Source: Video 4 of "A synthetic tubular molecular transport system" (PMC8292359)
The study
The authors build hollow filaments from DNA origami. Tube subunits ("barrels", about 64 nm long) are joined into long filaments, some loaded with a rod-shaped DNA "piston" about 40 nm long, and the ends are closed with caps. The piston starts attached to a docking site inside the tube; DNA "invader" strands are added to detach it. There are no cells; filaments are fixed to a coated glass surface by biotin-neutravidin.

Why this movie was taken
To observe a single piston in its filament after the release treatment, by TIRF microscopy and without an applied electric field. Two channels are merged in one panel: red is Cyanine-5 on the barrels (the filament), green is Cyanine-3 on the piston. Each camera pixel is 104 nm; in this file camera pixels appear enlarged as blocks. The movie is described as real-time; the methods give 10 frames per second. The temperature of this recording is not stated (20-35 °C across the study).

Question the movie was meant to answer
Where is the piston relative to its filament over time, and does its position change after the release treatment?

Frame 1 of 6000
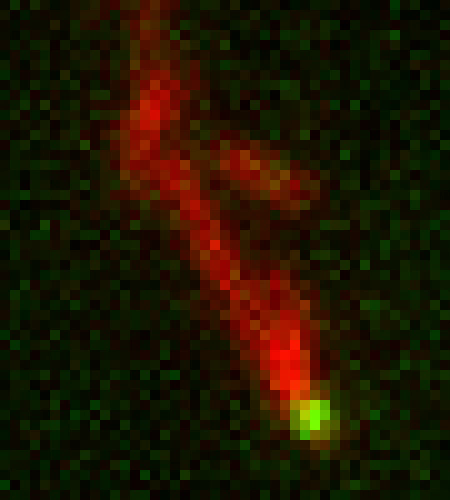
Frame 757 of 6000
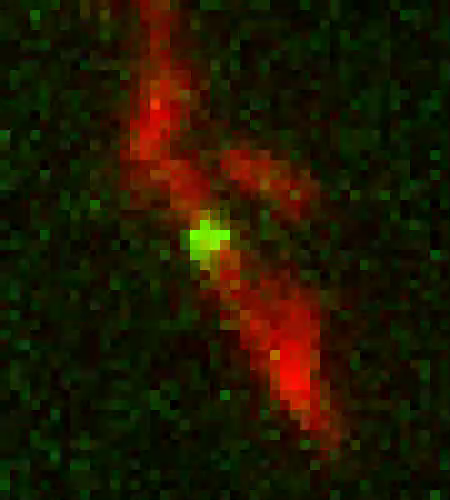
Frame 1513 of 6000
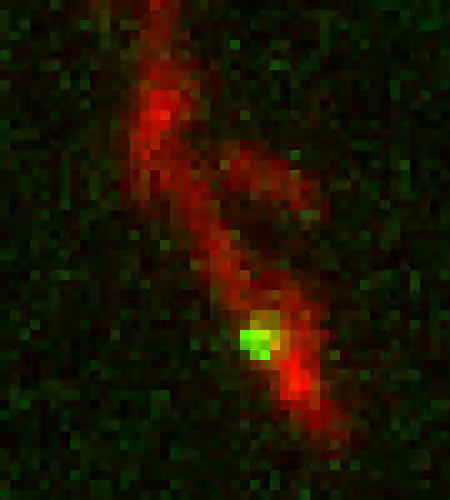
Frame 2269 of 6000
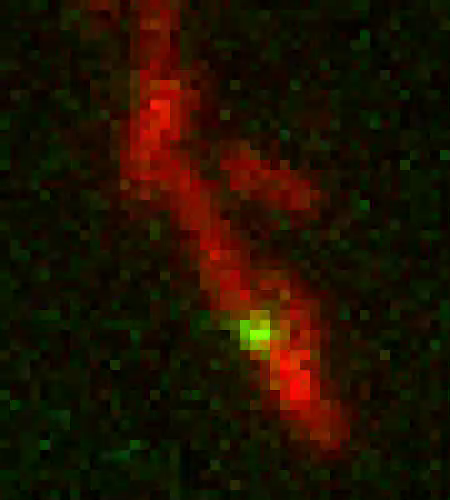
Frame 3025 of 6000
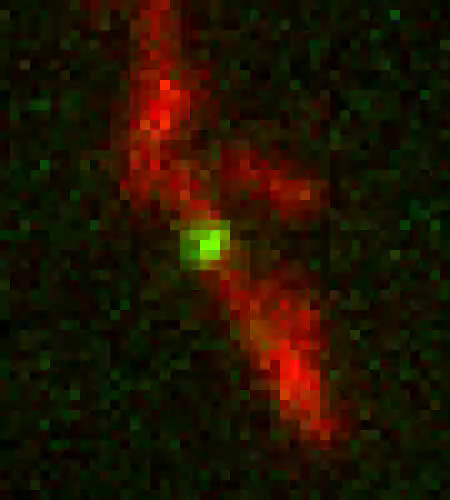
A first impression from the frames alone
The piston repeatedly stops at the same few places in a nominally uniform tube. Seen: the piston returns, minutes apart, to about 1.1, 1.5, 1.8, 2.2, 2.5 and 2.9 µm from the tip. In the contact sheets, frames 514, 685, 1711, 2269, 5475 and 5605 nearly coincide (about 1.1 µm), as do 4657, 5677, 5797 and 5809 (about 2.2 µm), and 3529, 4791, 4813, 5653 and 5989 (about 2.5-2.6 µm). The background describes identical barrels, which would give a flat track or one with a 64 nm period, not sparse stops about 0.36 µm (five or six barrels) apart. Inference: a few barrels or joints hold the piston through residual strand contacts, tight or misaligned joints, local bends, or surface anchors pressing on the tube. The near-regular spacing could be chance for one filament.

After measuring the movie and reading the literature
DNA piston sticks at fixed, uneven tube sites
A DNA rod diffusing inside one hollow DNA tube keeps returning to the same places for ten minutes, but the authors already report this and plot it for this very filament, and the seemingly even spacing of the stops is no better than chance.

What cannot be tested comes first: these movies do not show why the piston stops. What can be tested is whether it returns to the same places, and in the one filament of this movie it does.

I located the green piston in all 600 available frames with about 8 nm error and followed it along a 2.95 um track. After drift correction, favoured positions in the first and second five minutes matched (r = 0.76; best shifted control 0.33), and three separate thirds agreed with each other (0.52-0.69). None of 600 simulated pistons in a uniform tube reached this. Nor did any of 1800 simulated pistons hopping between identical wells one barrel apart. Wells of unequal depth, differing by about 0.7 kBT, gave similar values. So the barrels do not all behave alike, and the differences persist.

Several measurements go against the details. There are about eleven basins, not six stops, with centres 150 to 540 nm apart. Some 'coinciding' frames differ by 75 to 110 nm. The 0.36 um rhythm is matched by 28% of random placements of the same basins. The favoured basin shifts from 1.1 um early to 2.2 um late. The one-barrel rhythm is present but far weaker than in my lattice simulations, so I do not claim a strict lattice here.

Fixed sites repeat in 2 of the 4 other movies opened: cleanly in Movie 5, and in Movie 6 under an electric field that could itself produce them. The short two-piston Movies 2 and 3 did not beat their controls.

The best explanation is a fixed, uneven landscape in this tube. Whether faulty joints, loose strands, bends or surface anchors cause it is inference.

The source paper already says this. It states that particles such as this one get stuck repeatedly at conserved sites, and attributes that to localized roadblocks. Fig. 4a and 4c plot the trace and its energy profile with barriers up to 5 kBT, Fig. 3d shows a similar filament, and the supplementary traces I viewed show recurrent plateaus in many more pistons. The 64 nm repeat is averaged over 128 pistons in Fig. 5d. The nearest other paper opened, on origami rotaxanes, reports a barrier from leftover attachment strands. Only the spacing claim is absent from what I read, and it fails its test. The result is real, ordinary and already published.

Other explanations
1. Localisation, pixel bias, drift or file scaling. For: resampled blocks, uneven subpixel bins. Against: 8 nm fit error, no strong 104 nm signal, correlation rises after drift correction from 0.68 to 0.76. 2%.
2. Chance clumping of uniform slow diffusion. Against: 0 of 600 runs. <1%.
3. Designed 64 nm repeat alone, all barrels equal (the form used within each of the paper's simulations). For: paper's 64 nm autocorrelation over 128 pistons. Against: 0 of 1800 runs; barrel-scale r 0.75 against limits of 0.27-0.30. 2%.
4. Surface anchors or local bending. For: tubes are biotin-anchored. Not testable from the movies. About 25% as main cause.
5. Residual docking-strand contacts. For: paper suggests the docking recess for the 64 nm repeat. Against: 1 uM invader present; sites are uneven. About 15% as main cause.
6. A true 0.36 um super-period. For: 367 nm peak in both halves. Against: 28% of random placements match it; both halves share one track; other filaments peak at 220, 347, 371 and 484 nm, with no significance test of those. 4%.

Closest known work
PMC8292359 (source paper, opened): same filament, repeated stops, conserved sites and roadblock explanation. Left as new: only a formal check that neither uniform diffusion nor identical 64 nm wells suffices, and that the 0.36 um spacing is not special. PMC4980458 (opened at matching passages): origami ring on an axle; leftover attachment strands act as a steric barrier; much shorter track, static micrographs. PMC8429550 (opened): commentary on the source paper, no trap analysis.

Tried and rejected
Drift (corrected; correlation rose 0.68 to 0.76). Pixel locking (no strong 104 nm signal). Uniform diffusion (0 of 600). Identical 64 nm wells (0 of 1800; a first attempt, a check, returned nothing). Regular 0.36 um spacing (28% by chance). Strict 64 nm lattice in this filament (power 8.5 against simulated means of 52-277). Repeat in Movies 2 and 3 failed. Three literature searches found no separate report on origami tubes. Limits: every tenth frame only, so stops under 1 s unmeasured; well against gate, cause of sites, and dependence on salt or anchors cannot be run here.

